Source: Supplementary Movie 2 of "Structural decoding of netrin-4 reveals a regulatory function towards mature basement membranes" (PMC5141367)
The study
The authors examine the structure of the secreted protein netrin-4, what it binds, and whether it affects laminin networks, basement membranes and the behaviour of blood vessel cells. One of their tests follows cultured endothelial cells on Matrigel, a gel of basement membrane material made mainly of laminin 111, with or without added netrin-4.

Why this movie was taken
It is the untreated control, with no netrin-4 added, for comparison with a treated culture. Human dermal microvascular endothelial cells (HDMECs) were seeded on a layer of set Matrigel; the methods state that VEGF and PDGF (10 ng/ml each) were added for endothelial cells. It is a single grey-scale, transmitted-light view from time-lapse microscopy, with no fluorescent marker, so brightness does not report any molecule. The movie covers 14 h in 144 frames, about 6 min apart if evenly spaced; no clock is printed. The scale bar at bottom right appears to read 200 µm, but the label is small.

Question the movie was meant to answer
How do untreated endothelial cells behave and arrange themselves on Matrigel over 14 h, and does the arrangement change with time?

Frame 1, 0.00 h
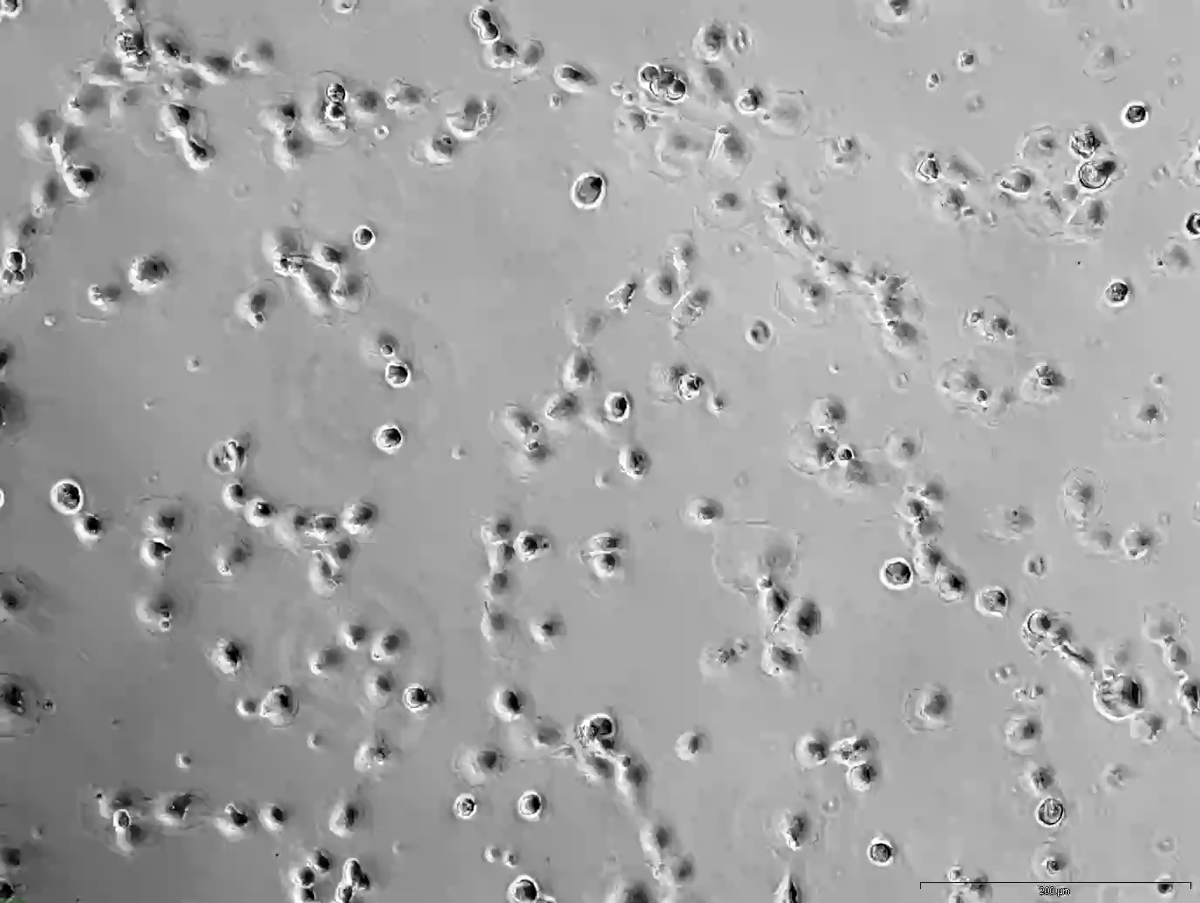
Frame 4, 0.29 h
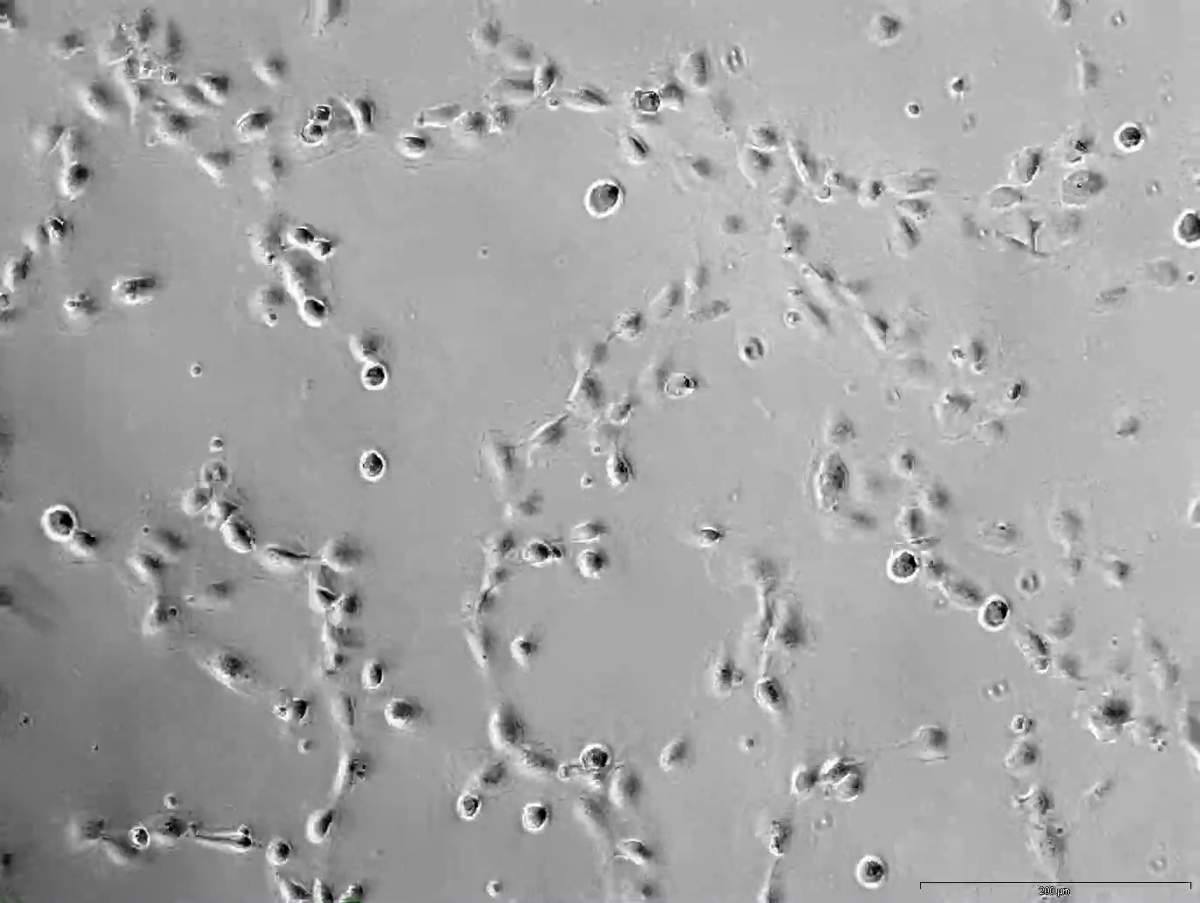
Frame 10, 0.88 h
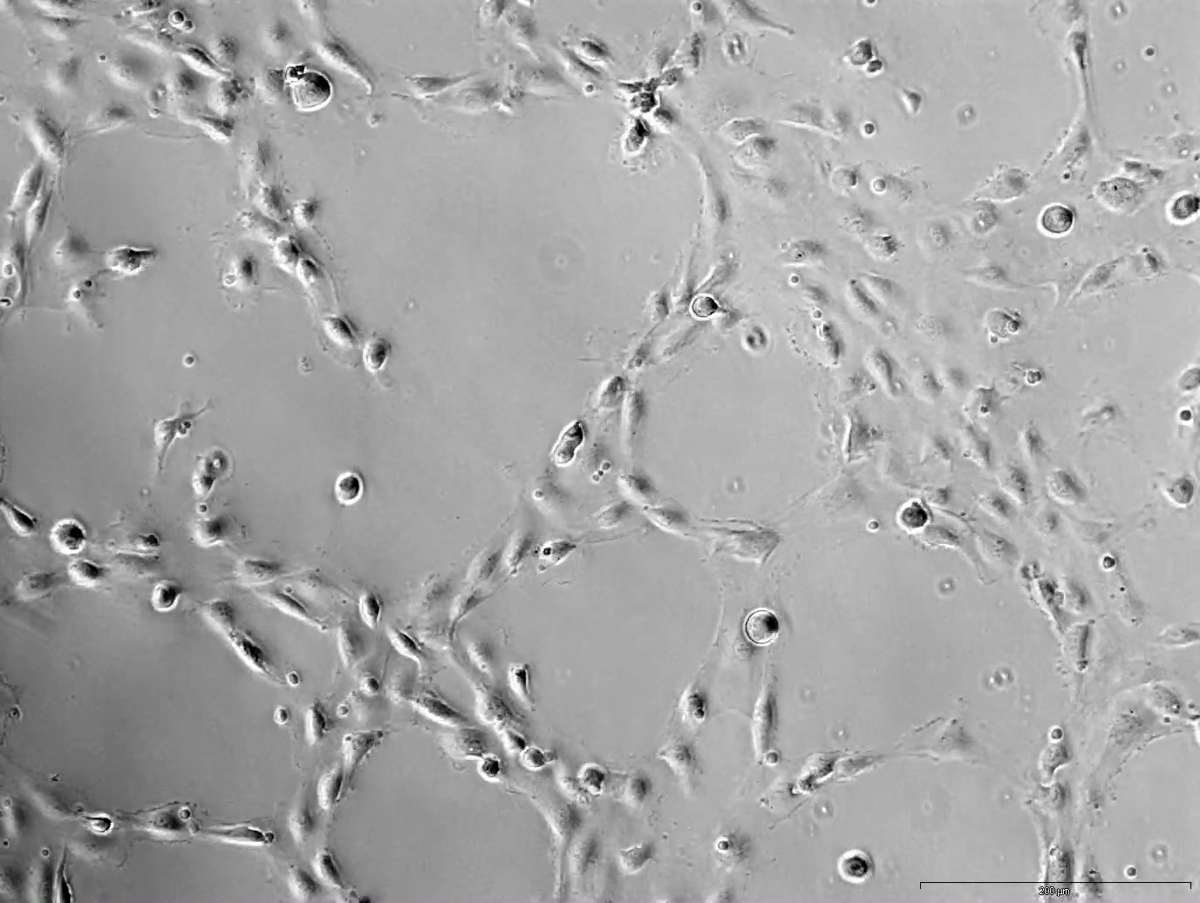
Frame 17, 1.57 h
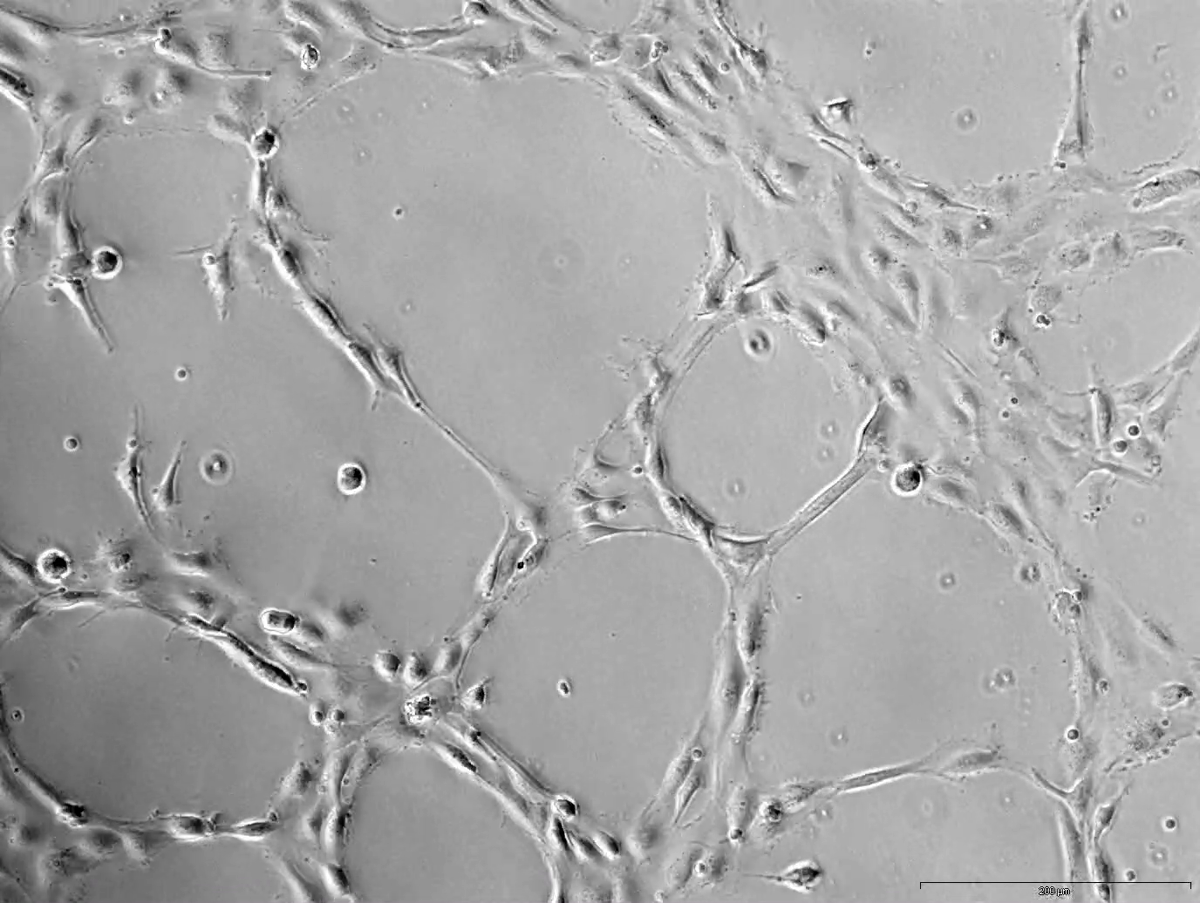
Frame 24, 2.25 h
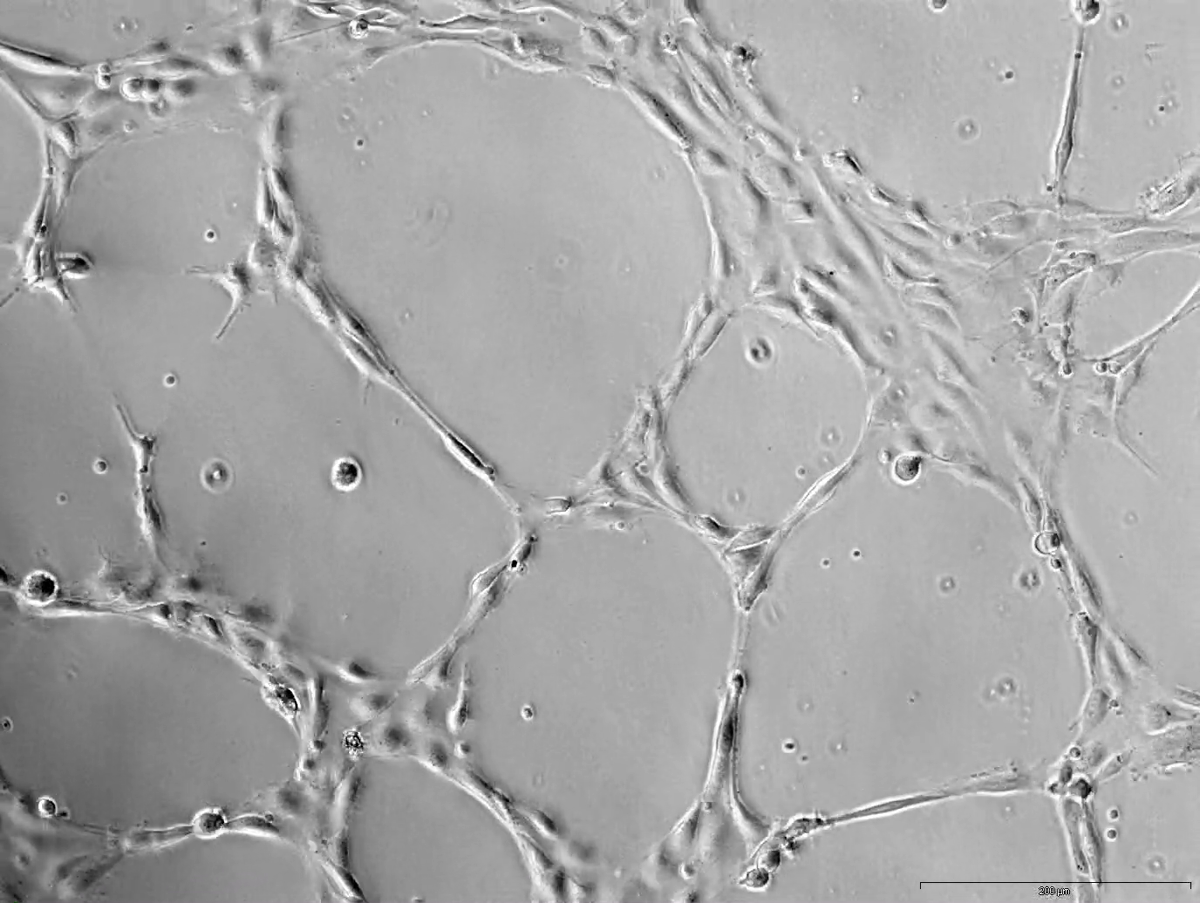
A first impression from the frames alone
An unspread round cell makes an out-and-back excursion of tens of micrometres, then stays parked for about 9 h. Seen: during the first 0.8-0.9 h, while rows condense into cords, the cell shifts by roughly 40-50 µm toward the lower-left cords. It moves back upward by a similar amount between about 1 and 5 h, and then stays almost still to 14 h. A nearby lens-like object keeps its place from about 0.9 h, so stage drift is unlikely after that time. This qualifies my earlier statement, based on a short interval, that the cell was not moved far. Inference: the cell never visibly spreads, so it may be a passive marker of gel being pulled first toward the forming lower-left cords and then the other way or relaxing. The later stillness would mean that far-field gel movement stops while cords go on snapping. Rolling, convection or weak crawling could also do this.

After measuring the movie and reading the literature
Round cell moves out, back, then parks
One rounded blood-vessel cell on soft gel moved about 50 µm towards one forming cell cord, then about 50 µm towards another, and then stayed put for nine hours, and the movie cannot tell whether it was pulled, carried by the gel or crawled.

The excursion is real, but its cause cannot be settled from this movie. One round cell in the large left mesh moved about 49 µm down and left in 1.1 h, paused, and then moved about 53 µm up and slightly right by about 5 h. It then stayed within 1-2 µm until 14 h. A stationary lens-like object in the dish rules out stage drift, and the cell is continuous in the early frames. It is the only out-and-back case among 7 long round-object tracks here and 13 in the netrin-4 movie.

The first reader suggested a passive marker of gel that was pulled and then relaxed. The key test, gel movement at the same depth, cannot be made. What can be measured does not favour a broad shared movement: the one round neighbour examined, 48 µm above, moved up while this cell moved down, though both went left. Two faint marks, 52 and 98 µm away, hardly moved, but may lie below the gel surface. Simple recoil is unlikely, since the cell ended about 16 µm above and 20 µm left of its start. Stillness of one cell does not show that far-field gel movement stopped.

I first favoured local tugging through thin links. A spike from the lower cord does point at the cell in frames 8-9, and the frame 9 streak exceeds 99.7% of bare-gel controls. A spur on the upper cord points at the cell during the return. But a direct test weakened the idea. Streak and travel agreed in 16 of 36 moving frames, no better than time-shifted pairings. Agreement was 0 of 5 early in the fast outbound stage, and the upper streak was no stronger than shading around control objects. Local tugging remains my best guess at about 40%; surface gel flow and weak crawling stay open.

The source paper does not describe this cell in the passages read, in Fig. 6, or in Supplementary Figs 8 and 9. Its movie serves only to show network formation. Cell-driven movement of Matrigel is already published: gel features move with cells as holes merge (PMC6834294), and beads are drawn under endothelial cords with little recovery (PMC6327038). What is left is one unusual path of one cell. Beads at the gel surface and many such cells would be needed to choose between pulling, flow and crawling.

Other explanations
1. Surface gel flow carrying the cell, the first reader's idea (about 30%). For: documented on Matrigel; most cells here moved 10-65 µm in the first hours (a loose search). Against: 1 of 1 round neighbour moved oppositely in y though in the same direction in x, and 2 of 2 marks examined at 52 and 98 µm barely moved. Not excluded: the neighbour was spreading, and the marks may lie deep or on the dish.
2. Weak crawling or blebbing by the cell (about 22%). For: outbound speed is ordinary here. Against: no spreading seen, and 9 h of stillness. Death or inactivity before frame 53 is not excluded.
3. Medium flow or rolling (about 7%). Loose specks hop between frames, so flow was not measured. The slow smooth path and long stillness argue against it.
4. Drift, swapped cells or tracking error (about 1%). Stationary lens and continuous identity.
Pure elastic recoil, as a form of rival 1, is disfavoured because the path overshoots its start by about 16 µm in height.

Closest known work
Nearest: PMC6834294 (passages opened). Same: cells, including microvascular endothelial cells, form networks on Matrigel; narrow clusters break and retract, holes merge, and 4 tracked gel features in epithelial cultures move with the cells, described as elastoplastic creep. Differs: no reversing bystander cell in the passages read.
PMC6327038 (passages opened). Same: endothelial cells on Matrigel draw embedded beads beneath forming cords, with limited elastic recovery. Differs: beads rather than a round cell, no reversal in the passages read.
PMC10721650 (abstract opening only): matrix plasticity and endothelial outgrowth; related, not compared.
Left as new: one reversing path of one round cell, cause unknown.

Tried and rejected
Updating-template tracking accumulated about 20 px of error in the lens, so it was replaced by fixed templates. Specks as gel or flow markers: many jump between frames. Gel texture: lost to compression in early frames. The first round-cell search found nothing even for the target, so its null is unused; the looser search mixed in out-of-focus objects. The dark-core search recovered the target as a positive control. The claim in my first report that streaks track the direction of travel was tested in a check and dropped.

